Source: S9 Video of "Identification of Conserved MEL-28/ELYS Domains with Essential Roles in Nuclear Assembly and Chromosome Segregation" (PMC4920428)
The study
The authors make full-length and shortened or mutated versions of MEL-28, a nucleoporin (nuclear pore protein), fused to GFP. They film them in live C. elegans embryos to learn what each part of the protein does. Matching human ELYS pieces are studied in cultured cells.

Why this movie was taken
It shows the full-length fusion, GFP::MEL-28, as the reference for embryos carrying a version without the AT-hook region (a DNA-binding motif). The matching figure panel uses a mel-28 mutant embryo expressing the fusion; the movie caption does not give the genotype. Embryos were dissected from adults and filmed by confocal microscopy at 22–24°C. Left: fluorescence, where bright signal is GFP::MEL-28. Right: apparently the same embryo in transmitted light (DIC); the caption does not name the panels. There is no separate DNA marker. Frames were taken every 3 s for 32 min; playback is 60x. Images may appear twice in the file. No clock or scale bar is printed.

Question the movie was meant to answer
Where is full-length MEL-28 in the cells of the early embryo, and does its distribution change over time?

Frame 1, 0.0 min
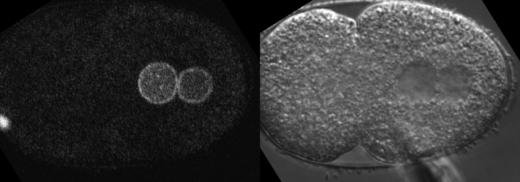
This is a one-cell *C. elegans* embryo just before its first mitosis, when the egg and sperm genomes still sit in separate pronuclei. The oocyte pronucleus normally migrates to meet the sperm pronucleus in the posterior half; the pair then moves to the centre, rotates with its centrosomes and enters division. MEL-28/ELYS is known from other work to bind chromatin and recruit other nucleoporins as pores are rebuilt after mitosis. The movie follows where the full-length protein goes as envelopes break down and re-form, the reference for embryos lacking the DNA-binding AT-hook region.

Here the pronuclei have just met: two GFP::MEL-28 rims touch, matching two granule-free areas in DIC. The rims fit MEL-28 in nuclear pores of intact envelopes, while fainter speckled signal inside exceeds the cytoplasm and may include a chromatin-bound pool, though no DNA marker tests this. The deep cortical indentations are probably the pseudocleavage furrow, a transient contraction rather than cytokinesis, since both pronuclei lie on one side of it. The bright spot at the opposite end is probably a polar body, marking the anterior; if so, the larger pronucleus nearer the middle is likely maternal and the smaller, posterior one paternal.

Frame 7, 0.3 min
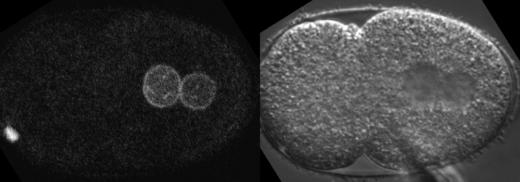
Both pronuclei are still enclosed and touching, so the embryo remains in prophase. GFP::MEL-28 keeps its two complete rims, as expected while nuclear pores are intact. Inside the larger, probably maternal pronucleus, the speckles now include a few short bright streaks. These could be MEL-28 on condensing chromosomes, but they are clear at only one moment and could instead be noise or a slightly different focal plane.

The pair tilts by only a few degrees, too little to call rotation. Most of its displacement goes with a shift of the whole embryo, so centration is not yet evident.

The cortex is the more active part: one side of the probable pseudocleavage furrow changes from a steep, smooth lip to a shallower, ruffled notch with small bulges, while the opposite side stays indented. This fits actomyosin still contracting and perhaps beginning to relax. From other work, the furrow normally regresses around this stage without dividing the cell.

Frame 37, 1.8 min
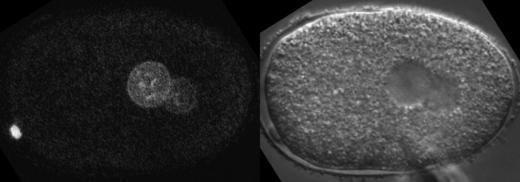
The embryo relaxes its cortex and moves its joined pronuclei toward the centre, while prophase advances and MEL-28 begins to shift from rim to interior. The furrow holds as a notch until about 1.1 min, then opens quickly and is gone by 1.8 min, leaving one undivided cell. This confirms pseudocleavage, probably as anterior actomyosin contractility falls.

From about 1.3 min the pronuclear pair moves anteriorly, a modest shift that the embryo's own drift does not explain, and its axis tilts roughly 10–15° further. This fits early centration, perhaps with rotation starting; in other work dynein pulling on microtubules drives both. The smaller pronucleus now looks dim and partly overlapped by its partner, so the pair may also be tipping out of the focal plane, and its fainter rim need not mean MEL-28 loss.

In the larger pronucleus, GFP::MEL-28 streaks recur from 1.2 min and become clear bright clumps. Its rim persists but dims by about a quarter as the interior brightens, until the two are about equal. The nucleus keeps its full diameter, so MEL-28 is probably starting to leave the pores for condensing chromosomes and a nuclear pool, though no DNA marker tests this.

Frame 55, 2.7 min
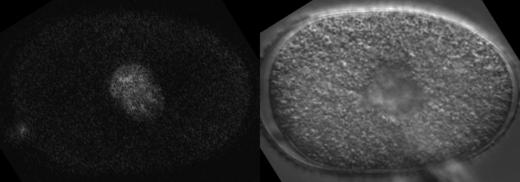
The embryo brings its joined pronuclei almost to the cell centre and rotates them, while MEL-28 keeps leaving the nuclear rim. The pair moves anteriorly by about a tenth of the embryo's length, and the line joining the two tilts from roughly 20° to about 50° off the long axis. This strengthens the earlier hint of rotation. From other work, dynein pulling on astral microtubules drives both movements, setting the centrosomes along the long axis for the first spindle; no centrosome is labelled here.

GFP::MEL-28 clumps persist and shift inside the larger pronucleus, and by 2.7 min the smaller one holds bright patches too, consistent with chromosomes condensing in both. At 2.4 min the larger nucleus still has its full diameter, but only a thin edge remains, no brighter than the interior, so the gradual fading is probably real departure of MEL-28 from pores. The last step, at 2.6–2.7 min, coincides with the probable polar body fading and the smaller pronucleus brightening, so a focus change probably exaggerates it. The signal remains within the nuclear outlines, with no obvious spread into the cytoplasm, so the envelope probably still holds it.

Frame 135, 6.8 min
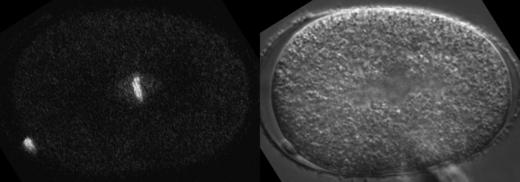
The embryo goes from late prophase to metaphase, and GFP::MEL-28 moves from the nuclear periphery, through a diffuse nuclear pool, to the chromosomes. The pronuclear pair swings on to about 75° by 2.9 min, and the smaller nucleus leaves view by about 3.6 min, so rotation is nearly complete. From 3.3–3.7 min the in-focus nucleus shows its full diameter and a sharp DIC border but no GFP rim. MEL-28 has therefore probably left the pores while envelope membranes remain. In other zygotes MEL-28 and its Y-complex partners also leave the envelope early in prophase, before it becomes permeable (PMC10355831).

Bright rods at 3.4–4.7 min, probably condensed chromosomes, gather into a plate by 5.4 min. The plate lies roughly across the long axis, implying that the spindle has aligned along it. Its two parallel lines fit MEL-28 on the opposite poleward faces of holocentric chromosomes, where other work places it at kinetochores. Their gap does not clearly widen, arguing against anaphase.

The diffuse pool keeps its size until about 4.8 min, then shrinks, and it loses half its brightness between 6.2 and 6.8 min, leaving a faint spindle-shaped haze. It probably disperses through the permeable envelope, diluting into the cytoplasm, though some may join the plate.

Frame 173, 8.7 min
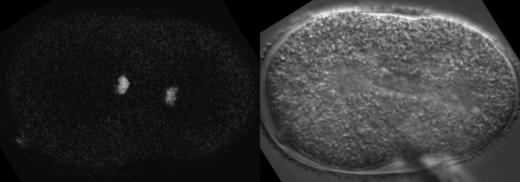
The embryo goes through anaphase and begins cytokinesis, and GFP::MEL-28 stays with the chromosomes throughout. At 7.1 min its two parallel lines are at their sharpest, supporting the poleward-face reading. By 7.4 min they have split into two sister sets, probably after separase cut cohesin. The sets move apart quickly until about 8.0 min, then more slowly, reaching roughly a fifth of the embryo's length apart.

Their connecting line swings back and forth from about 7.5 min, 10–20° to each side of the long axis and about once every 24 s, so the spindle is rocking. In other work, this comes from cortical dynein pulling on astral microtubules, more strongly at the posterior.

From 8.0 min the thin GFP bands become broader, mottled masses. MEL-28 may be spreading over chromatin before pores re-form, but tilted plates could look similar, and no rim is visible yet.

At 8.7 min the cortex indents on both sides between the sets, probably the cytokinetic furrow starting to ingress.

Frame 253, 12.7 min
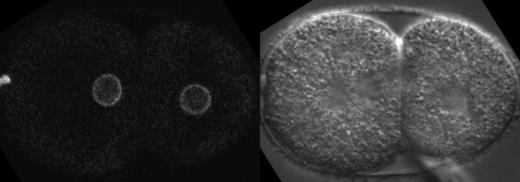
The embryo completes its first cleavage and rebuilds a nucleus in each daughter, as GFP::MEL-28 goes from compact chromatin to nuclear rims. The furrow cuts in from both sides, and by 10.0 min a boundary spans the embryo. The larger cell lies on the probable polar-body side, supporting the anterior assignment: it is AB, and the smaller posterior cell is P1. Final abscission cannot be judged here. The chromosome sets rock a few more times at the same rhythm, with shrinking swings that are nearly gone by 9.5 min.

The GFP masses already show brighter edges at about 9.1 min, less than two minutes after the sets parted and while the furrow is still closing. AB's is a clear small ring by 9.5 min, both are rings by 10.0, and by 11.4 min the rims are smooth and round. This fits chromatin-bound MEL-28 seeding pores as membranes enclose the chromosomes, a role known from other work. The nuclei roughly double in diameter between 10.0 and 12.7 min, probably through nuclear import and membrane addition. Their rims dim, perhaps because MEL-28 spreads over more surface, while speckled signal remains inside.

The nuclei also separate further, with P1's moving posteriorly. Radially aligned granules anterior to AB's nucleus probably mark a lingering aster.

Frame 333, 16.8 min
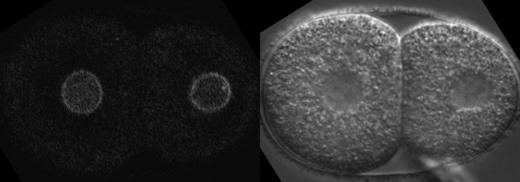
Both daughter cells enlarge and reposition their nuclei, and full-length GFP::MEL-28 lies at the nuclear rims with speckled signal inside; AB shows the first sign of the next prophase. The nuclei widen by about a third, more than doubling in volume if roughly spherical. Import and membrane growth probably drive this, with DNA replication expected but unmarked here. From about 15.6 min AB's interior brightens, and its rim falls from roughly three times the interior signal to less than twice by 16.8 min. P1's stays near three times. AB's nucleus is still widening, so this is not loss of focus, and MEL-28 has probably begun to leave AB's pores. No chromosome-like rods are visible yet.

AB's nucleus moves steadily anteriorly to near its cell's centre, into the granule-poor area where the aster probably lay. This fits microtubule-based centring. P1's nucleus moves posteriorly until about 14.7 min, then stays off-centre. From 14.7 min it holds a persistent bright spot near its posterior rim, perhaps MEL-28 on chromatin or an envelope fold.

AB's cortex bulges briefly beside the cleft at about 12.9 and again at 13.4 min, and the boundary blurs and bows before becoming sharp and straight by 16.8 min. The contact probably shifted or tilted, then flattened; nothing suggests the cells fused.

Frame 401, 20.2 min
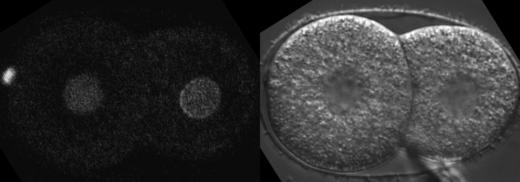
AB probably enters late prophase first, with P1 following. AB's GFP::MEL-28 rim is fading by 17.3–17.9 min and gone by 18.5, leaving a diffuse pool with a few bright specks around 19.0–19.6 that could be condensing chromosomes. P1 keeps a sharp rim until about 19.0 min, then its interior fills in while a fainter rim remains. AB's loss at nearly full nuclear diameter, while P1 stays crisp, suggests real departure of MEL-28 from pores. By 20.2 min the polar body has come into focus, so the latest blurring of AB's nucleus is less trustworthy. In other work, AB divides about two minutes before P1, partly through more PLK-1 and weaker checkpoint delay (PMC7859328).

P1's nucleus stays posterior, then moves toward its cell's centre, mostly after 19 min. Its bright spot shifts around the rim, perhaps the start of nucleus–centrosome rotation.

The flat cell contact bows into P1 as AB rounds, probably because AB's mitotic cortex tenses and its pressure rises.

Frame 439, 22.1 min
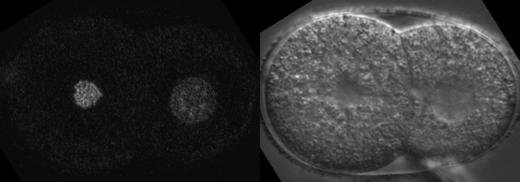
AB goes from late prophase into prometaphase, with P1 about three minutes behind, judged by when each loses its rim. AB's GFP::MEL-28 resolves into bright rods by 20.8 min, probably condensed chromosomes. From 21.1 min its territory contracts, and by 22.1 min it is a compact, mottled mass about 70% of its earlier diameter with little diffuse pool around it. This repeats the first division's sequence: the nuclear pool is probably lost through a permeable envelope while spindle microtubules gather the MEL-28-bearing chromosomes. No parallel lines appear yet, so congression may be incomplete, or the plate may be forming face-on to the view.

P1 still has a visible rim at 20.5 min. It fades by about 21.1–21.5 min, leaving faint speckles in a slightly enlarged nucleus. The sharp DIC border at 22.1 min suggests that MEL-28 again leaves the pores before the nuclear boundary disappears.

P1's nucleus shifts modestly toward the AB contact, consistent with centration and perhaps nucleus–centrosome rotation, though no centrosomes are labelled.

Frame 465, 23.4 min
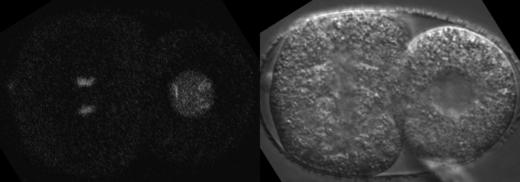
AB divides its chromosomes across the embryo's long axis, while P1 is still in late prophase. AB's GFP::MEL-28 mass shrinks until 22.6 min, splits into unequal, overlapping masses by 22.8, and resolves into two bars by 23.4 as their spacing roughly doubles. This supports my face-on plate suggestion: the spindle probably pointed partly toward the viewer, then tipped into the imaging plane during anaphase. The polar body appears sharply and fades again around 23.0–23.4 min, so the embryo may have rolled or the focus shifted, and the measured spacing may not be pure separation. MEL-28 stays with the chromosomes, as in the first division.

AB lengthens along the same transverse direction, and its cleft with P1 deepens as P1 rounds. The elongating AB probably pushes against the eggshell, though a roll would contribute. No AB furrow is visible yet.

P1 keeps its DIC nuclear border without a clear GFP rim, while bright streaks emerge inside, probably condensing chromosomes.

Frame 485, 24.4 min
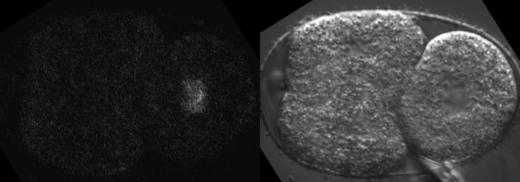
P1 moves from late prophase into prometaphase, while AB starts to divide its cytoplasm. P1's GFP::MEL-28 rods sharpen from 23.6 min, as expected if the chromosomes are fully condensed. The surrounding nuclear pool then narrows, mainly along the embryo's long axis, from nearly round to about two-thirds as wide as it is tall by 24.4 min. Envelope permeabilisation and spindle capture of chromosomes probably drive this, nearly three minutes after AB's territory began to contract. The narrowing hints at a transverse plate and a longitudinal spindle, unlike AB's. The abrupt dimming after 24.1 min, with the DIC nuclear border shrinking to a smudge, comes while AB's chromosomes are also out of view, so an off-centre focal plane probably exaggerates both.

AB's two chromosome sets vanish one after the other, by about 23.6 and 24.1 min. They probably leave the focal plane as the polar body comes into view in DIC; losing MEL-28 from chromatin would not match the first anaphase. AB's anterior cortex flattens, then notches at 24.4 min, probably an early furrow. Its small bulge beside P1 disappears by 24.3 min, suggesting transient blebbing as the cortex tenses, while the cleft deepens.

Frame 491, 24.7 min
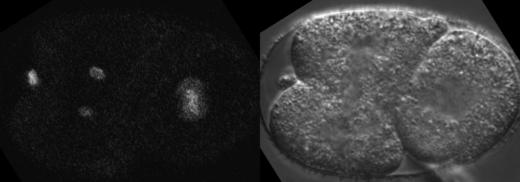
AB is in late anaphase and dividing its cytoplasm, while P1 gathers its chromosomes into a plate. AB's two compact GFP::MEL-28 sets reappear in sequence at 24.6–24.7 min along with the polar body's signal, confirming that they had left the focal plane without losing MEL-28. Between the sets, AB's anterior notch becomes a deep cleft, with the polar body lodged at its mouth as a small round body in DIC. This fits an actomyosin furrow positioned by the spindle, although refocusing probably exaggerates its speed.

P1's signal forms a bright, narrow core across the long axis by 24.6 min, supporting a longitudinal spindle. A diffuse halo still surrounds it, matching a wide granule-poor area in DIC. The MEL-28 halo fits soluble or spindle-associated protein not yet dispersed.

AB also extends over P1's shoulder, narrowing the gap between them, probably as its elongating spindle and contracting furrow push cytoplasm against the eggshell.

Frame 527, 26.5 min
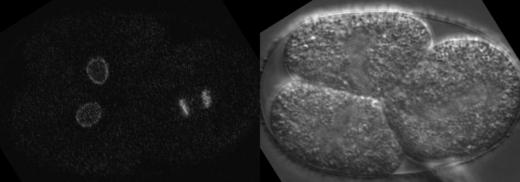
AB finishes cleaving and rebuilds two nuclei while P1 passes from metaphase into anaphase, so one embryo shows MEL-28 in both states. AB's compact GFP::MEL-28 sets are small flattened rings by 24.8–25.0 min, about two minutes after they parted, then round up and more than double in area. This repeats the chromatin-to-rim sequence, and probably reflects pore assembly followed by import and membrane growth. AB's furrow deepens mainly from the anterior surface, and a boundary reaches P1 by about 25.6 min, although abscission cannot be judged. The polar body's compact signal moves inward with this furrow, by about a tenth of the embryo's length, and leaves focus after 25.8 min; the closing daughters are probably drawing it between them.

P1's plate resolves into two parallel lines from 24.8 min, fitting MEL-28 on opposite poleward faces. The surrounding haze holds steady until about 25.5 min and is nearly gone by 25.9, again just before chromosome separation, supporting a soluble or spindle-associated pool dispersing. The sets split by 26.2 and roughly double their spacing by 26.5, moving near the embryo's long axis. This confirms P1's longitudinal spindle, with anaphase roughly three minutes after AB's.

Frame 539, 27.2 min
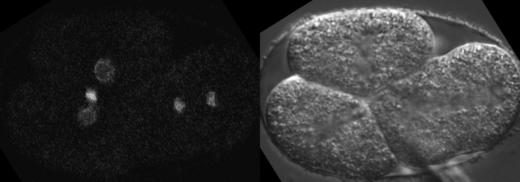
P1 moves through late anaphase and probably begins cytokinesis, while AB's two daughters keep their rebuilt nuclei. P1's GFP::MEL-28 sets move apart until their spacing is about half as much again, steadily and then more slowly, so MEL-28 again stays on segregating chromatin. Their connecting line swings by about 25° one way until 26.8 min and back by 27.0, at nearly the first division's rhythm and probably driven by cortical pulling on astral microtubules. Both sets are still compact and mottled, without a clear rim.

P1's cortex beside the AB daughter that overlaps its shoulder changes from convex to concave from about 26.9 min. This fits an early, one-sided furrow because the dip lies roughly over the space between the sets, but rounding of the AB daughter or refocusing could contribute.

AB's nuclei keep sharp rims until 27.0 min, then look smaller and more filled as a bright compact signal appears between them. This is probably the polar body, now deep between the AB daughters, as its earlier inward drift with the furrow predicts. The focal plane has probably reached the nuclear caps, so this is not evidence of shrinkage or of MEL-28 leaving the pores.

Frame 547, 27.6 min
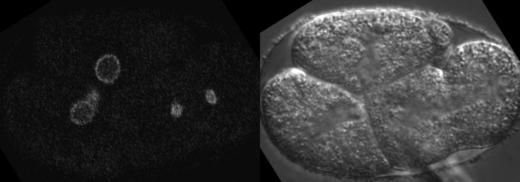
P1 is now clearly in cytokinesis. The shallow dip beside the overlapping AB daughter sharpens by 27.4 min and becomes a steep notch by 27.6, roughly over the gap between the chromosome sets. This supports an actomyosin furrow rather than only a focus change. It still cuts in from one side, as P1's opposite surface stays smooth.

P1's GFP::MEL-28 sets separate only slightly further, so anaphase movement is slowing, while their connecting line tilts about 10° more. The posterior set perhaps shows a brighter edge at 27.6 min, which could be the first sign of rim formation, but both remain compact.

The AB daughter pushes out a rounded protrusion toward P1 that is clear by 27.4 min and granule-filled by 27.6. This is probably a bleb, where pressure drives cytoplasm past weakened cortex, although a lobe entering focus could look similar.

AB's nuclei regain sharp, full-width rims by about 27.4 min, confirming that their filled look came from the focal plane.

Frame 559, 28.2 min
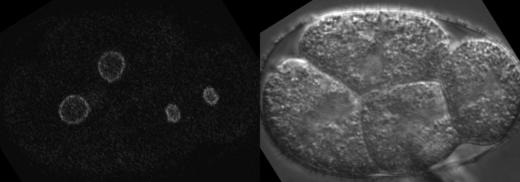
P1 finishes partitioning into EMS and P2, making a four-cell embryo, and starts rebuilding their nuclei. The one-sided notch extends across P1 as a boundary, mostly by about 27.8 min, and it reaches the opposite side by 28.2; abscission cannot be judged. The cell over P1's shoulder is ABp and its anterior sister ABa. ABp now abuts both EMS and P2; in other work, Notch signalling from P2 makes ABp differ from ABa.

GFP::MEL-28 goes from compact masses to small rings, in P2 by about 27.9 min and in EMS by 28.0–28.2. This third repeat of the chromatin-to-rim sequence fits MEL-28 seeding pores on chromatin.

ABa's nucleus widens by about a quarter and moves away from ABp's, which grows less. Import and centring probably contribute, although the fading polar body shows that focus changes too.

ABp's protrusion disappears by 27.7–27.8 min, consistent with a retracting bleb or refocusing.

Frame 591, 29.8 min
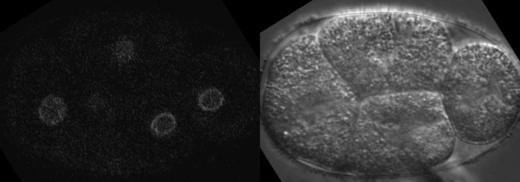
EMS and P2 enlarge their rebuilt nuclei while the four cells settle into broader contact. Both nuclei go from small, angular rings to round GFP::MEL-28 rims, EMS by about 29.0 min and P2 by 29.2, and are about 1.4 times wider by 29.8. This is the third time rim recovery is followed by fast growth, probably driven by import through new pores and by membrane addition. EMS's nucleus also moves toward its cell's centre, probably microtubule-based centring, while P2's shifts little.

ABp's rim blurs from 28.7 min and ABa's by 29.8. This is probably focal drift, because a faint signal at the likely polar-body site returns; mitotic exit of MEL-28 from pores also seems early, only about four minutes after reassembly.

ABa's free shoulder advances along ABp toward the eggshell, as ABp's anterior edge retreats. The contact lengthens and steepens, probably through adhesion and cortical relaxation after cytokinesis. Their nuclei keep moving apart, ABa's anteriorly and ABp's posteriorly and away from EMS.

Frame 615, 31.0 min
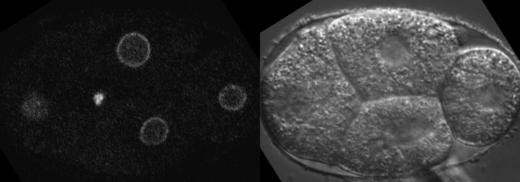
The four cells remain in interphase, with GFP::MEL-28 at their nuclear rims as they enlarge and centre their nuclei. ABa shows a sharp rim until 30.4 min, then blurs at 30.6 just as ABp's full rim and the polar body's compact signal return. This abrupt swap means the two AB nuclei lie at different depths, and it confirms that ABp's earlier blur was not loss of MEL-28 from pores. ABa's present filled look deserves the same caution, since its sister, normally near-synchronous, still has an intact rim.

P2's nucleus moves steadily posteriorly, out of the half facing EMS, while EMS's moves anteriorly toward its cell's centre and ABa's also continues anteriorly. ABp's nucleus drifts posteriorly until about 30.4 min and then stays put. After the focus jump the polar body and ABp are nearly still while the other three nuclei keep moving, so whole-embryo drift is not the cause. Microtubule-based centring after division is likely. EMS and P2 nuclei are only slightly wider than at 29.8 min, suggesting that their fastest growth is over.

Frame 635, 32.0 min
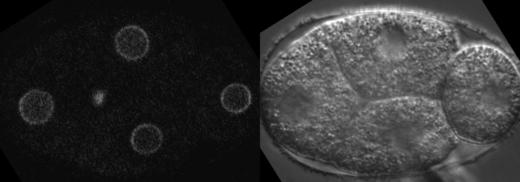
The embryo ends the movie at the four-cell stage with all four cells in interphase and full-length GFP::MEL-28 back in every nuclear envelope. ABa's rim emerges from its filled disc between 31.3 and 32.0 min as the polar body's signal weakens and spreads. The focal plane has therefore moved toward ABa's equator, confirming that its blur was not MEL-28 leaving the pores.

EMS's nucleus moves anteriorly and away from ABp, nearly reaching its cell's centre, which supports microtubule-based centring. ABp's nucleus instead shifts toward the eggshell, off-centre in this plane, so simple centring may not explain it. EMS and P2 nuclei look about a tenth wider, through slow growth or better focus. ABp's shoulder beside P2 changes from a ragged point to a steep edge, perhaps cortical remodelling or focus.

Across three mitoses, those of the zygote, AB and P1, MEL-28 cycled from interphase rims to probable mitotic chromosomes and back, the reference pattern for testing the AT-hook region.

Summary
The early embryo repeatedly takes its nuclei apart and rebuilds them, and GFP::MEL-28 follows each cycle. The pronuclei meet with intact rims (0 min), while a pseudocleavage furrow relaxes by 1.8 min. The pair then centres and rotates. The rim dims from about 1.2 min, and no rim remains on the full-sized nucleus by 3.3–3.7. MEL-28 fills a nuclear pool, marks probable chromosomes gathering into a plate (5.4–7.1 min) and separates with them by 7.4 min, on a spindle that rocks about once every 24 s. The zygote cleaves into AB and P1 by about 10 min; rims start at about 9.1 min and are smooth by 11.4.

AB repeats the cycle first, with its rim fading from about 15.6 and gone by 18.5 min, anaphase near 23 and new rims by 24.8–25.0. P1 follows about three minutes later, with rim loss near 21.3 min, anaphase by 26.2 and new rims by 27.9–28.2. AB divides transversely and P1 longitudinally. The movie ends with four interphase cells (32.0 min) after three mitoses. From other work, chromatin-bound MEL-28 seeds new pores; here the chromatin-to-rim sequence fits that role, without testing it.

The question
Full-length MEL-28 lies at the nuclear rim in interphase, with weaker signal inside (0.0, 11.4, 32.0 min). In prophase the rim fades and rods emerge within a diffuse nuclear pool (1.2–4.7, 15.6–20.8, 19.0–23.6 min). At metaphase it forms parallel lines, probably on poleward chromosome faces (5.4–7.1, 24.8–25.9 min). It stays on separating sets in anaphase (8.7, 23.4, 27.2 min), then returns to rims as nuclei re-form (9.1–11.4, 24.8–25.3, 27.9–28.2 min). The movie therefore answers clearly that its distribution changes cyclically. It answers only partly where: chromosomes, kinetochores and pores are inferred without markers, and focus shifts blur some timings.

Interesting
1. MEL-28 leaves the rim while the DIC nuclear border persists (3.3–4.7, 22.1, 23.4 min), and in the zygote its nuclear pool stays sharply bounded until about 4.8 min. Pores therefore probably lose MEL-28 before the envelope leaks. Fairly confident, because the fading happens at full nuclear diameter, and it agrees with other zygotes, where MEL-28 leaves before the permeability barrier breaks (PMC10355831). There it had left by pronuclear meeting; here touching pronuclei still have bright rims. Image in z-stacks with other nucleoporins and a soluble nuclear reporter, timed from anaphase.

2. The probable polar body keeps compact, filled GFP signal, moves inward with AB's furrow (24.6–25.8 min) and reappears deep between the AB nuclei (27.2, 32.0 min). Its chromatin may hold MEL-28 without building a growing nucleus. In other work AB-lineage cells engulf the second polar body about five minutes after the four-cell stage (PMC11581207), so at 27 min it may only be trapped in the cleft. Identity is likely and engulfment a guess; focus was lost in between, and autofluorescence is possible. Test with histone and plasma-membrane markers in three dimensions, and with embryos lacking GFP.

3. P1's furrow cuts in visibly from one side, beside ABp (27.2–27.6 min), and AB's mainly from the anterior. Neighbour contact may restrain contractility on the other side. Low to moderate confidence, from one plane. Test by imaging labelled myosin in intact embryos and isolated blastomeres.

